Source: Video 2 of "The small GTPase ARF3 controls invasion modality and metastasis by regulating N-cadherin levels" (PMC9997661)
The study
The authors deplete ARF GTPases, their regulators and their interactors one by one with lentiviral shRNAs in PC3 cells, a human metastatic prostate cancer line, and film the cells in 3D culture to measure size, shape and movement.

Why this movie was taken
It shows the control condition of the screen. The cells carry a scrambled (Scr) non-targeting shRNA from a vector that also encodes mem:Venus, a membrane-targeted yellow-green fluorescent protein (shown green). It marks cells that received the vector; cells without it are not seen in this channel. Cells were plated as a suspension of single cells on a layer of Matrigel (extracellular matrix), in medium with 2% Matrigel, and kept at 37°C for 4 h before imaging. Single panel, Venus channel only (Video 1 is described as phase). IncuCyte, 10x objective, one image per hour for 96 h. No clock or scale bar is visible in the frames supplied.

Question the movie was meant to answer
What do control cells, plated singly in matrix, do over four days in size, shape and position, and do they all behave alike?

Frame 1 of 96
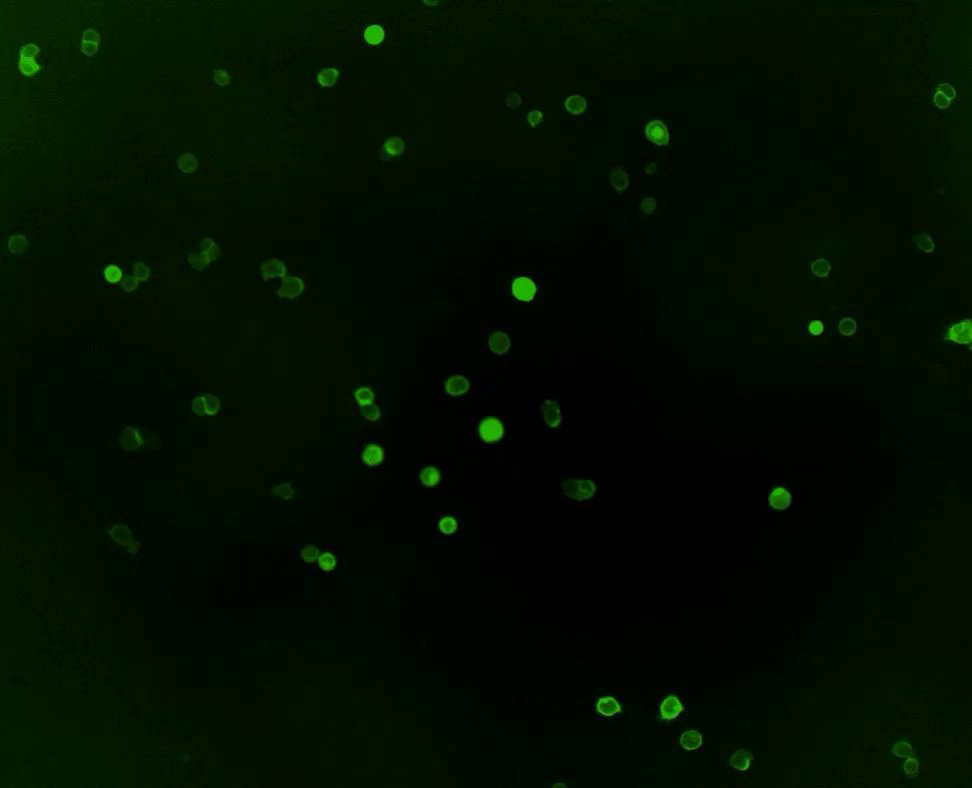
These are PC3 cells, a human metastatic prostate cancer line, settling on a laminin- and collagen IV-rich Matrigel bed. In such matrix, as known from other work, integrins bind the ligands and signal to actin, survival and growth pathways. PC3 cells in 3D then form mixed groups that are round, locally spread or drawn into spindle-shaped chains (PMC7955138). ARF GTPases, which control membrane traffic and so the supply of receptors and adhesion proteins to the surface, are not targeted here. The scrambled shRNA therefore sets the baseline for how much control cells grow, spread, move and join, and how much they vary.

About 4 h after plating, most cells are still round, as expected of cells recently detached and only beginning to engage the matrix. Roughly half of the labelled cells are alone; the rest already touch others in doublets or trios, often with a brighter border where two membranes meet. One frame cannot tell recent division from incomplete dissociation or chance contact. Mem:Venus outlines the plasma membrane as a rim in many cells. Its level differs widely, probably through different lentiviral integrations, and the brightest look solid, perhaps from saturation or signal above and below focus. A few cells are angular or pointed and one at the right edge is already spread, which suggests early adhesion.

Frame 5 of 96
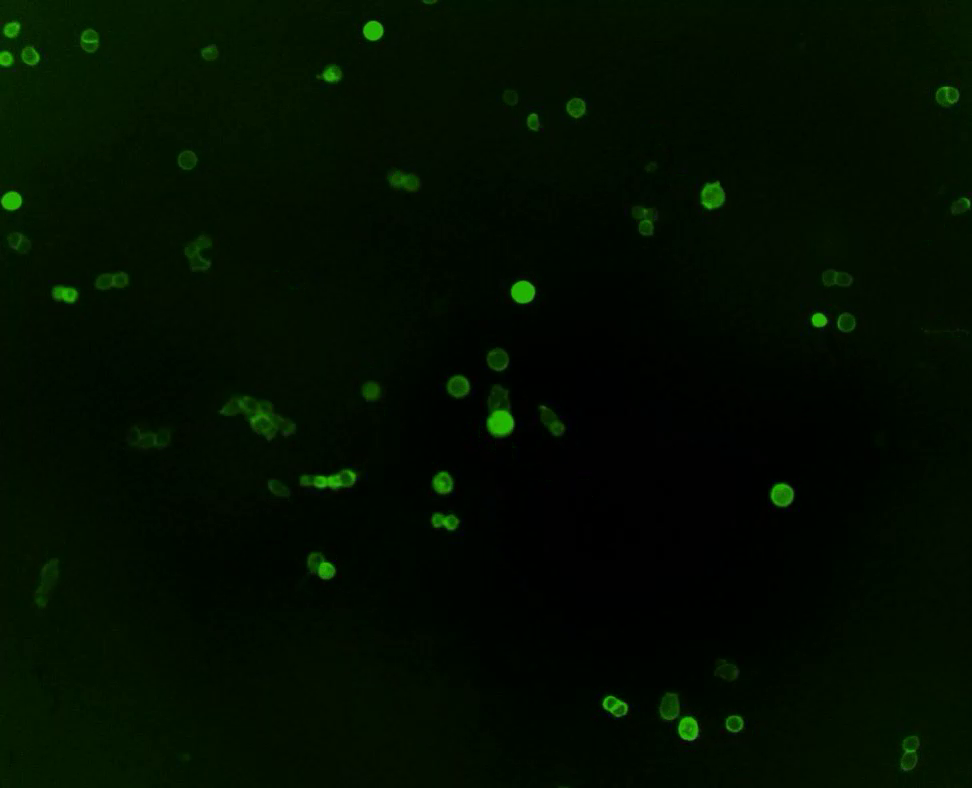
The control population is splitting into cells that crawl and cells that stay put, while division and joining both begin. One dim doublet travels about four cell diameters, meets a very bright round cell and works its way around it; that cell and several other round ones barely move, perhaps because they are weakly adherent, quiescent or dying. Movers become elongated or pointed, which suggests integrin traction and actomyosin contraction.

Several singles become pairs of similar, smaller cells. Some of them round up an hour earlier, as mitosis would predict, so these doublets are probably sisters.

Cells also gather by migration: a moving pair joins a stationary doublet and forms an irregular cluster, and neighbours stretch toward each other and assemble into a short chain, leaving one round cell behind. Contact is not always lasting, since a tight group near the upper left corner loosens into separate cells. Early cluster size therefore reflects both proliferation and encounter.

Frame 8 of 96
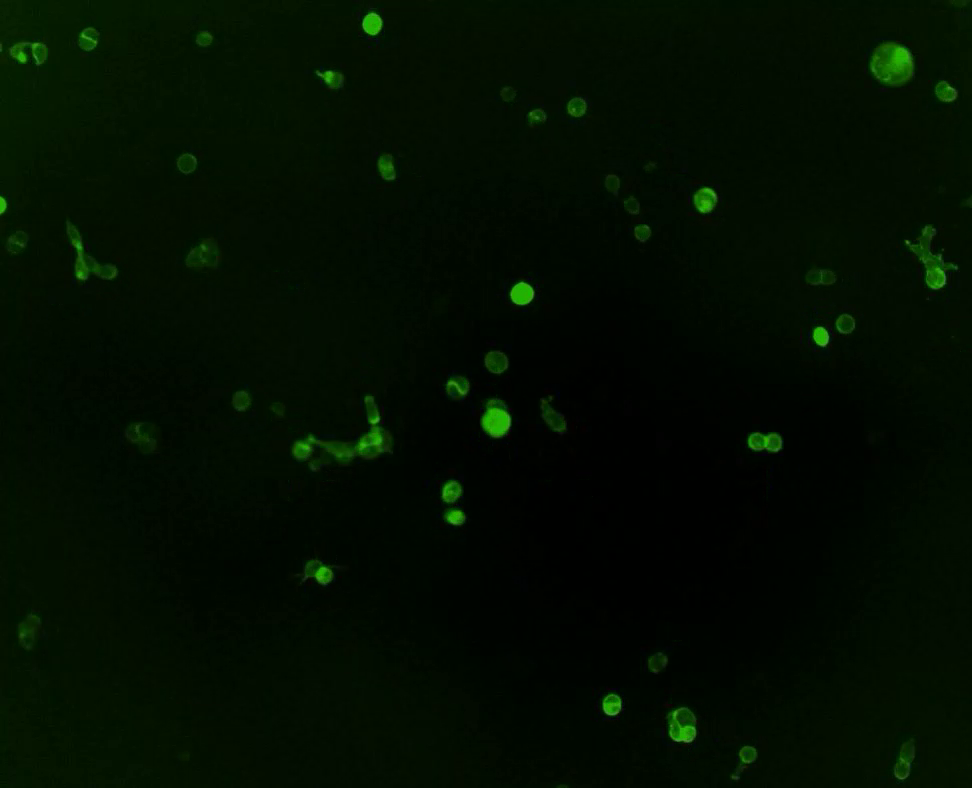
Collisions and divisions both build clusters now, but the joined cells keep exchanging partners. On the left, two doublets that had only just parted turn toward each other, line up and merge within three hours into a branched group with a spindle-shaped cell pulled outward. The earlier short chain did not last: it splits, part joins the nearby irregular cluster, and that cluster leaves two cells behind, then stretches into a strand with other arrivals. A dim trio elsewhere separates. Such loose cohesion would fit other work in which PC3 cells lacked α-catenin and aggregated loosely (PMC3554680), though junctions are not labelled here.

Several singles divide. An isolated round cell becomes two equal cells within an hour, and this probable sister pair then moves about two cell diameters without separating. Other doublets stay in place while their shared border turns or bends into an S, so they are probably rotating, with each partner crawling against the other.

A cell or group with branched protrusions and a giant round body, perhaps polyploid or a compact cluster, enter at the right, while several single round cells remain inert.

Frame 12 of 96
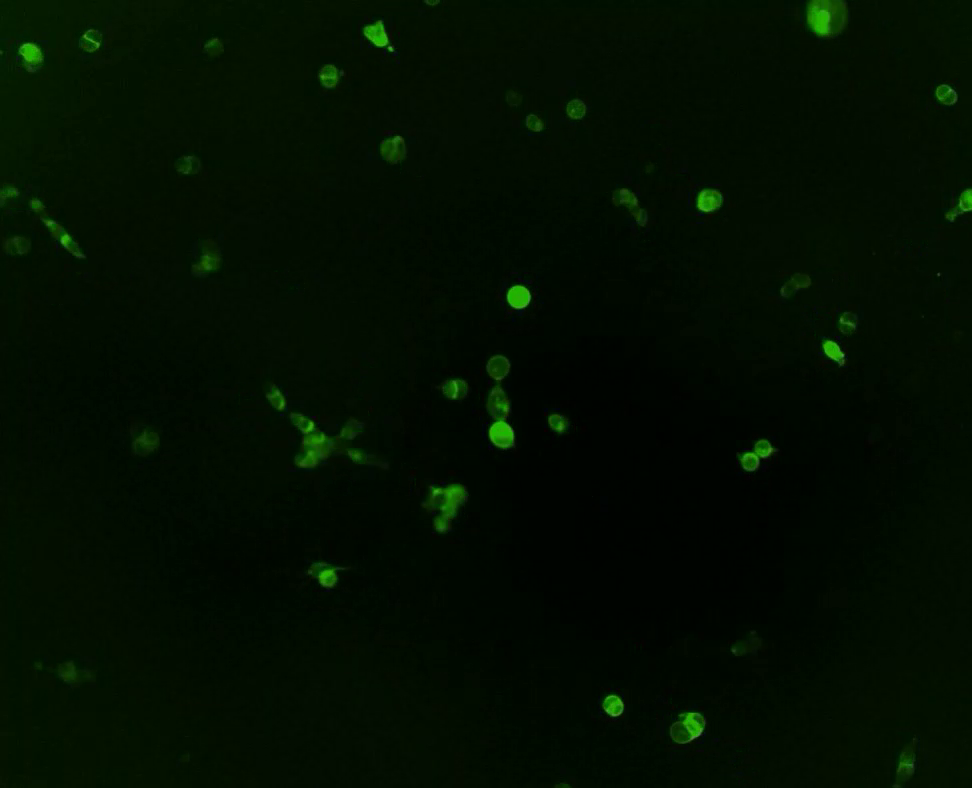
Some of the control cells that looked inert were only slow to engage the matrix. A very bright cell near the upper edge stays round for two more hours, then spreads into an angular shape with a small tip. The bright cell at the centre briefly draws out a point, and another elongates. This corrects my suggestion that such cells might be dying, although one bright sphere still has not changed. The delay probably reflects slower integrin engagement and polarization.

Clusters keep trading members. The strand bunches up, releases a dim pair that crosses to two bright cells that had just joined, and a new irregular group forms there; the remainder extends arms again. The dim trio also regroups. At the centre, the circling partner moves beneath the bright cell, then back above it, and stretches to bridge it to a previously isolated round cell.

Several stationary singles now show a dividing border, probably from mitosis, although rotation of an existing pair could also reveal one. Division in place thus continues alongside migratory assembly.

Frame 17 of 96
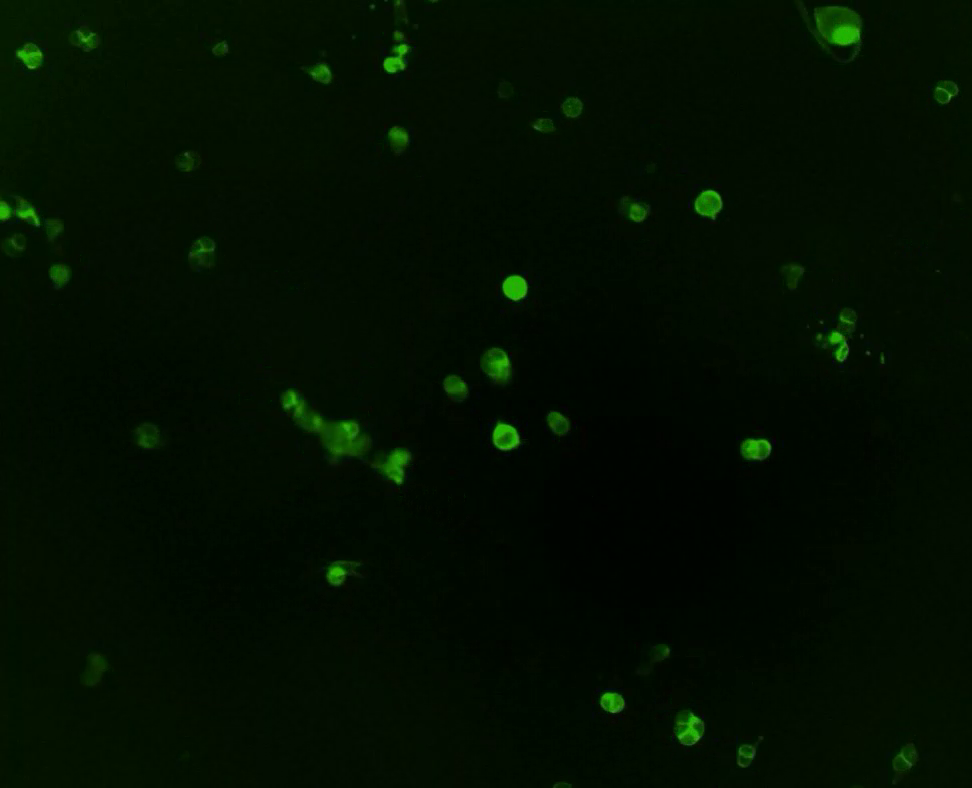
Migration keeps remodelling the large groups, while small stationary ones begin to compact. The left strand thins and breaks, then the neighbouring irregular cluster reaches its near fragment while the far fragment rejoins. Within two hours they form one continuous cord, which bunches up and leaves only a narrow neck between them, probably as actomyosin contraction competes with weak cohesion. At the centre, the bridging cell lets go of the bright cell and folds into a tight group with the upper round cell.

Elsewhere, two touching spheres flatten against each other, and the lower cluster rearranges from a short column into a four-part rosette with crossed borders. A doublet near the upper left also gains crossed borders, probably through a second division.

Two bright cells, one near the upper edge and one at the right, now have scattered membrane-positive particles around them, which appear over about two hours as the cells become ragged. This could be apoptotic fragmentation, but also shedding during migration or debris from a neighbour; in the phase movie of the same field, whole bodies remain at both places. The bright sphere remains inert.

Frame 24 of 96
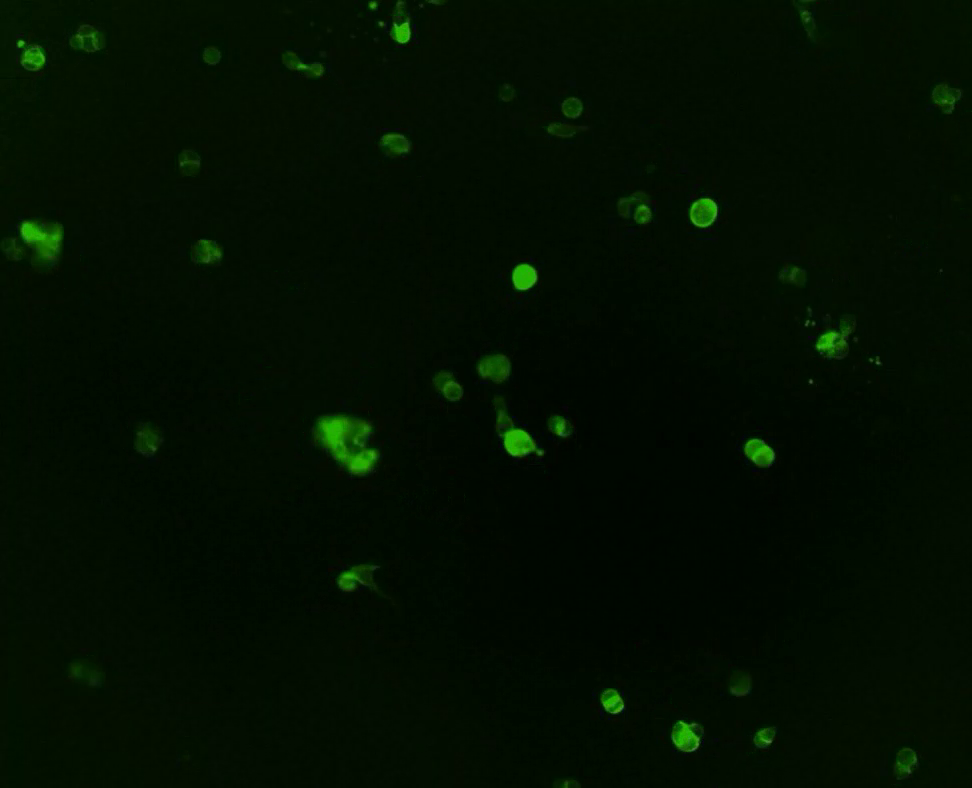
The control population is consolidating: its large groups now hold together after contracting, while single cells and small groups still trade members. The left cord shortens within about two hours into one compact mass, losing its neck, and then only changes outline. Scattered cells at the left edge likewise converge into a tight cluster. Actomyosin tension seems to be prevailing over the earlier tendency to break.

Exchange persists at the centre, where a dim cell leaves the upper group by sending a thin process to the bright cell, attaching there, then releasing its rear. It is probably the former bridging cell returning. The lone cell beside them rounds up and is a doublet within three hours, as division would predict.

The giant body now looks like a group rather than one polyploid cell: a dim elongated partner curls against its bright round part, then both unfold into a teardrop and withdraw upward. The phase movie of the same field shows several cells in it, so this is collective movement.

The particle-surrounded cells stay whole: one group rounds up and the upper one elongates. Shedding or a neighbour's debris therefore fits better than apoptosis of the whole cell. The bright sphere remains inert.

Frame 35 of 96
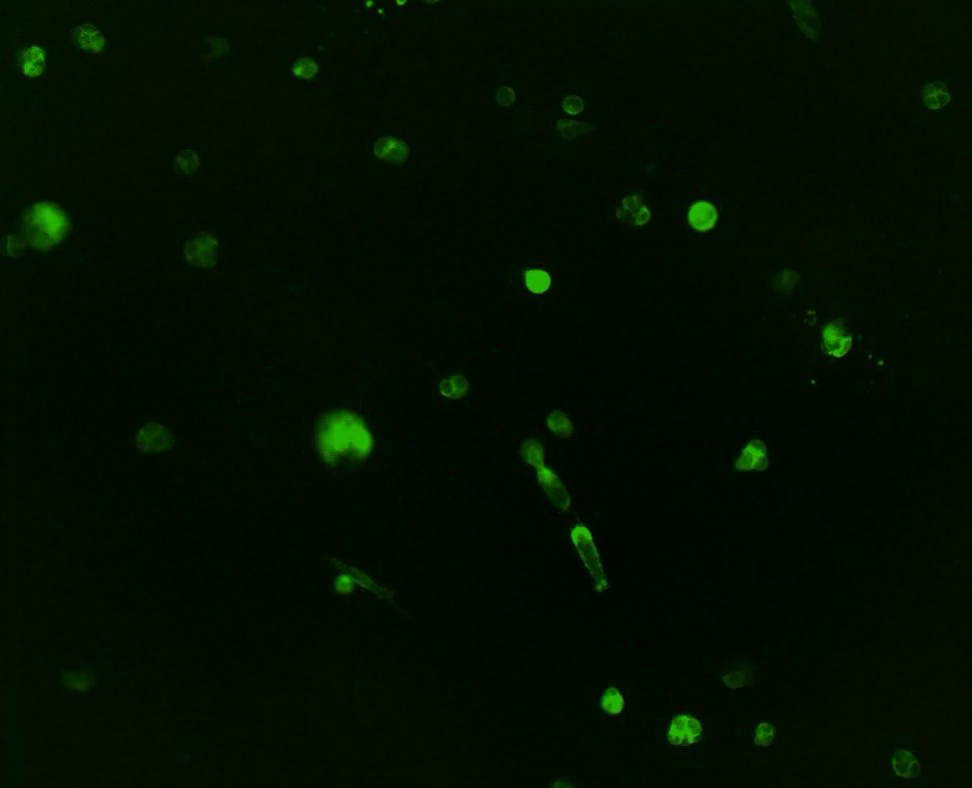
The control cells now diverge further: the central group becomes migratory while the largest clusters round up. The bright central cell, briefly bare of protrusions and detached from its dim neighbours, is rejoined and pushes a long process away from them for about five hours. Its body creeps only about two cell diameters in six hours, then covers more than that in two as it slides into the process and separates from the dim cells trailing behind. That slow-then-fast sequence suggests an adhesive anchor forming in front, then contraction and rear release. The followers advance too, perhaps pulled or using the same track.

A spindle cell farther down extends and retracts repeatedly without leaving its round partner, so protrusion alone does not produce travel.

The left mass and left-edge cluster become smoother and rounder, while several small groups tighten into rosettes with more visible borders, through division, rearrangement or both. The solid-bright sphere above the central group drifts slightly and gains a lasting corner, so it may not be inert.

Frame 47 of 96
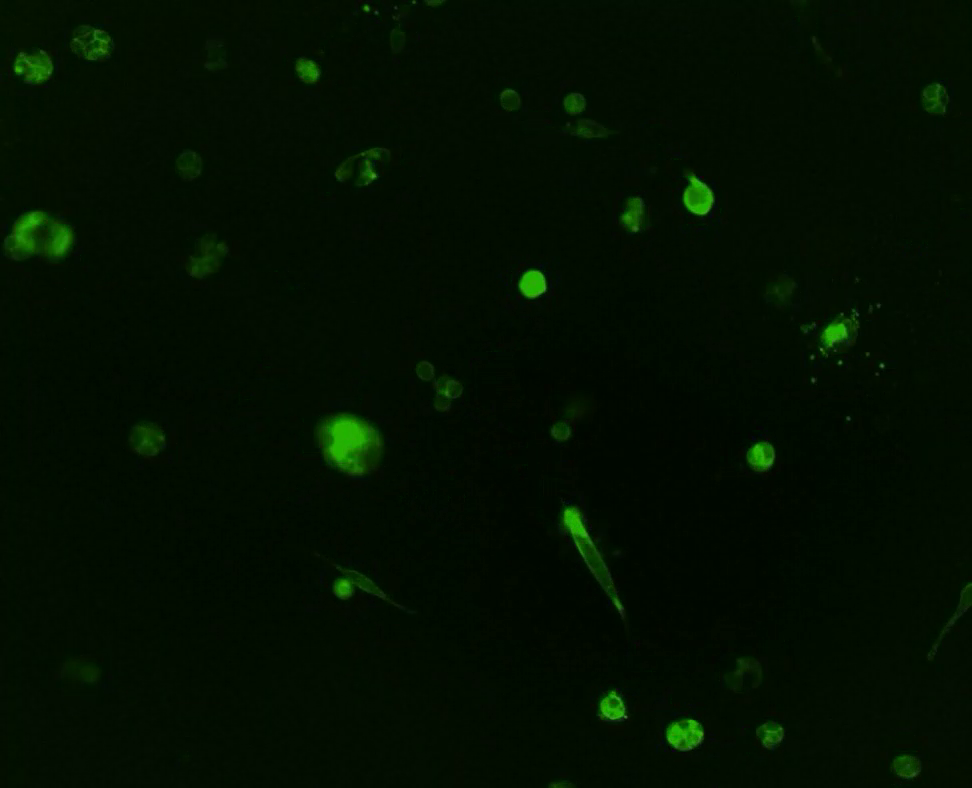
The control population is diverging into growing rosettes and groups that still re-form, and the first clear cell losses appear. The trailing dim cells rejoin the bright cell in one continuous strand within an hour. Its front gains about two more cell diameters in three hours, then almost stops for the next eight, probably because both ends are anchored and pulling against each other. During this stall a ragged mass bulges from the strand's flank for two to three hours and leaves dim particles; the phase movie of the same field shows a burst of blebs and lasting debris there, so one cell probably dies while the rest survive. Just behind the strand, one partner of a doublet turns within an hour into a diffuse membrane ghost while the other stays round, as lytic death would predict.

The small doublet above sends out a process and releases a spindle cell, which later rounds up close to the remaining cluster, so leaving is reversible. Four cells are visible there now, so division or previously hidden cells must have contributed.

Near the upper left, one rosette enlarges and gains borders, as proliferation would predict. The left-edge mass reopens into lobes around a dim centre, which is not evidence of a lumen. A round bright cell or group extends a finger and partly retracts it, while the solid-bright sphere loses its corner. Particles increase around the right-hand group, which stays compact and slightly enlarges in phase.

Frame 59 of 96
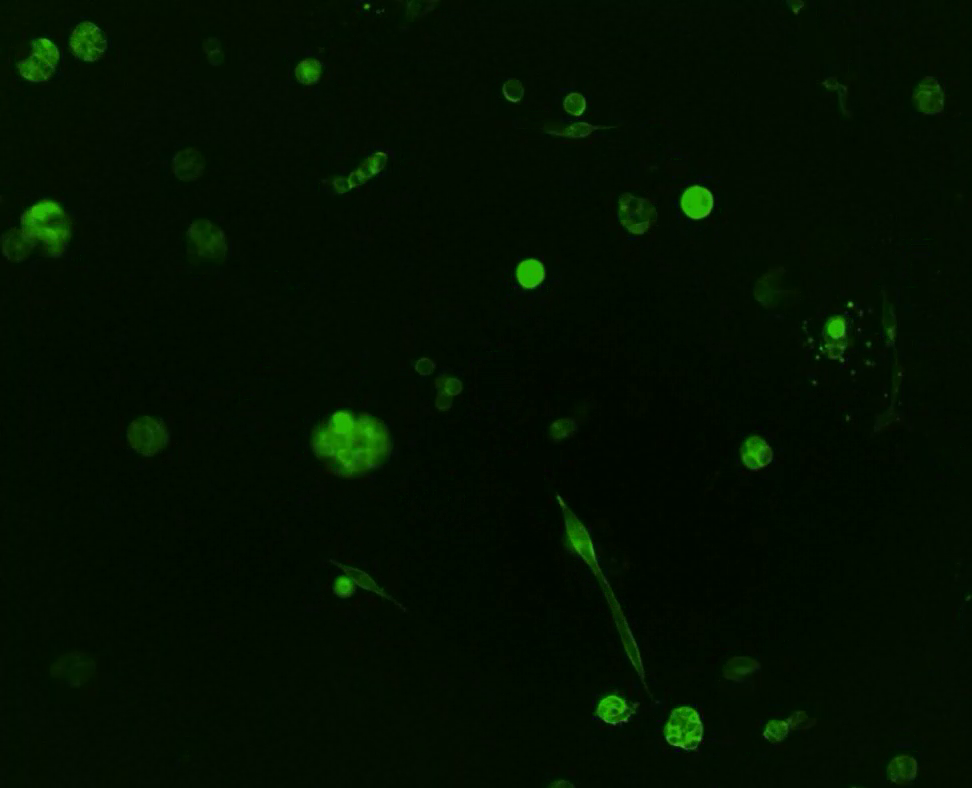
The control cells remain split between compact growth and invasive-looking extension, and the central strand now breaks its stall. Its bright rear cell first slides forward, so that a dim round companion comes to lie beside it. Within about two hours a thin process then extends backward past this rider, and the rear cell becomes a spindle while the rider stays round on its flank. The front also advances, and the strand nearly doubles, from about six to eleven starting cell diameters, before its rear tip retracts a little, probably because adhesion at both ends outlasts contraction.

The group right of the upper-left rosettes opens, splits and rejoins within hours, ending as a single-file row. A motile cell arrives from above the particle-surrounded group, rounds up a few cell diameters from it, then stretches into a spindle that runs past it. In that group one bright cell rounds into a compact sphere among dimmer members; the whole group keeps enlarging in phase, so this need not be death.

Several rosettes enlarge and gain borders, as proliferation would predict. Bright cells shift position inside the large left mass, so it is still rearranging or rotating. The solid-bright sphere regains a corner for several hours, then smooths again: it is alive, probably, but poorly anchored.

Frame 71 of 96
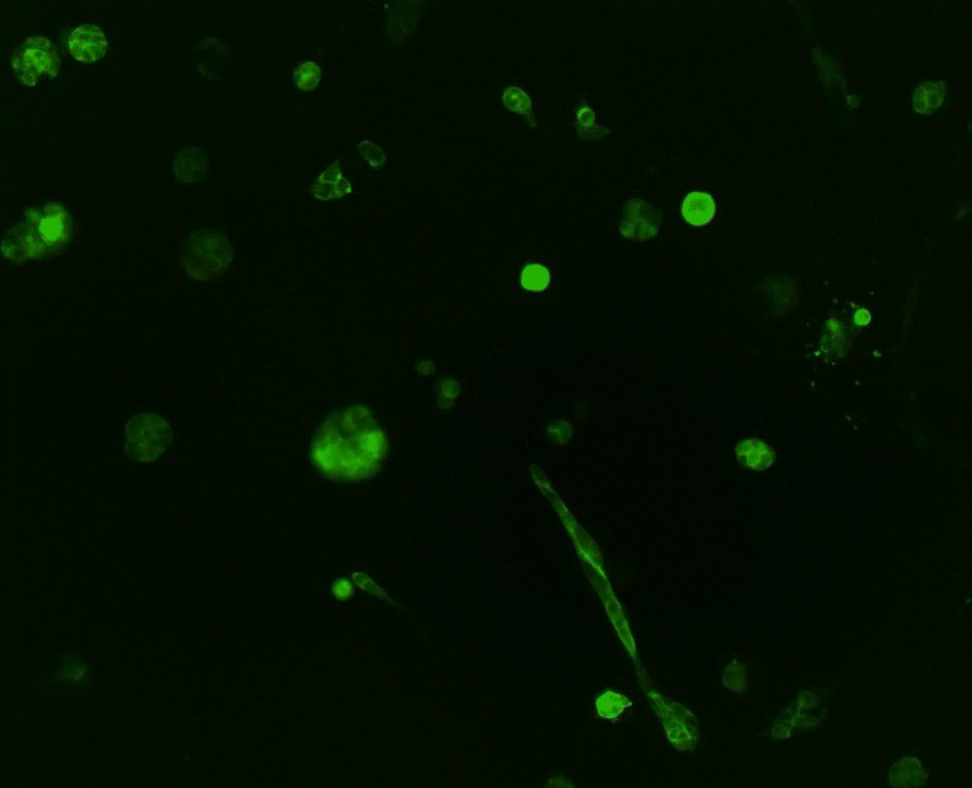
The migrating strand now recruits a compact rosette, so compact growth and invasive-looking extension are not separate fates, as I had implied. The strand's leading tip touches the rosette within two hours. Over the next several hours the rosette's near cells form a neck and its round body becomes a teardrop. The strand also gains internal borders, making a multicellular cord: its round rider is drawn into line, and cells may also be entering from the rosette or dividing in place. The rosette probably gives the tip a cell–cell anchor, and shared tension stretches both.

A spindle can divide too. The round cell's spindle partner retracts and re-extends, then draws in its processes and thickens within two hours, and two hours later a bright border crosses its body, as mitosis would predict.

Exchange continues elsewhere. The single-file row splits, rejoins, stretches and releases one cell again, while the spindle beneath the upper pair moves onto the left-hand round cell.

In the particle-surrounded group, the bright sphere bulges out at the margin but stays whole and in contact, and the dim body enlarges by about a fifth in phase. This fits a rounded, still attached cell better than loss of the group. The visiting spindle moves away. Several other rosettes enlarge in place, as proliferation would predict.

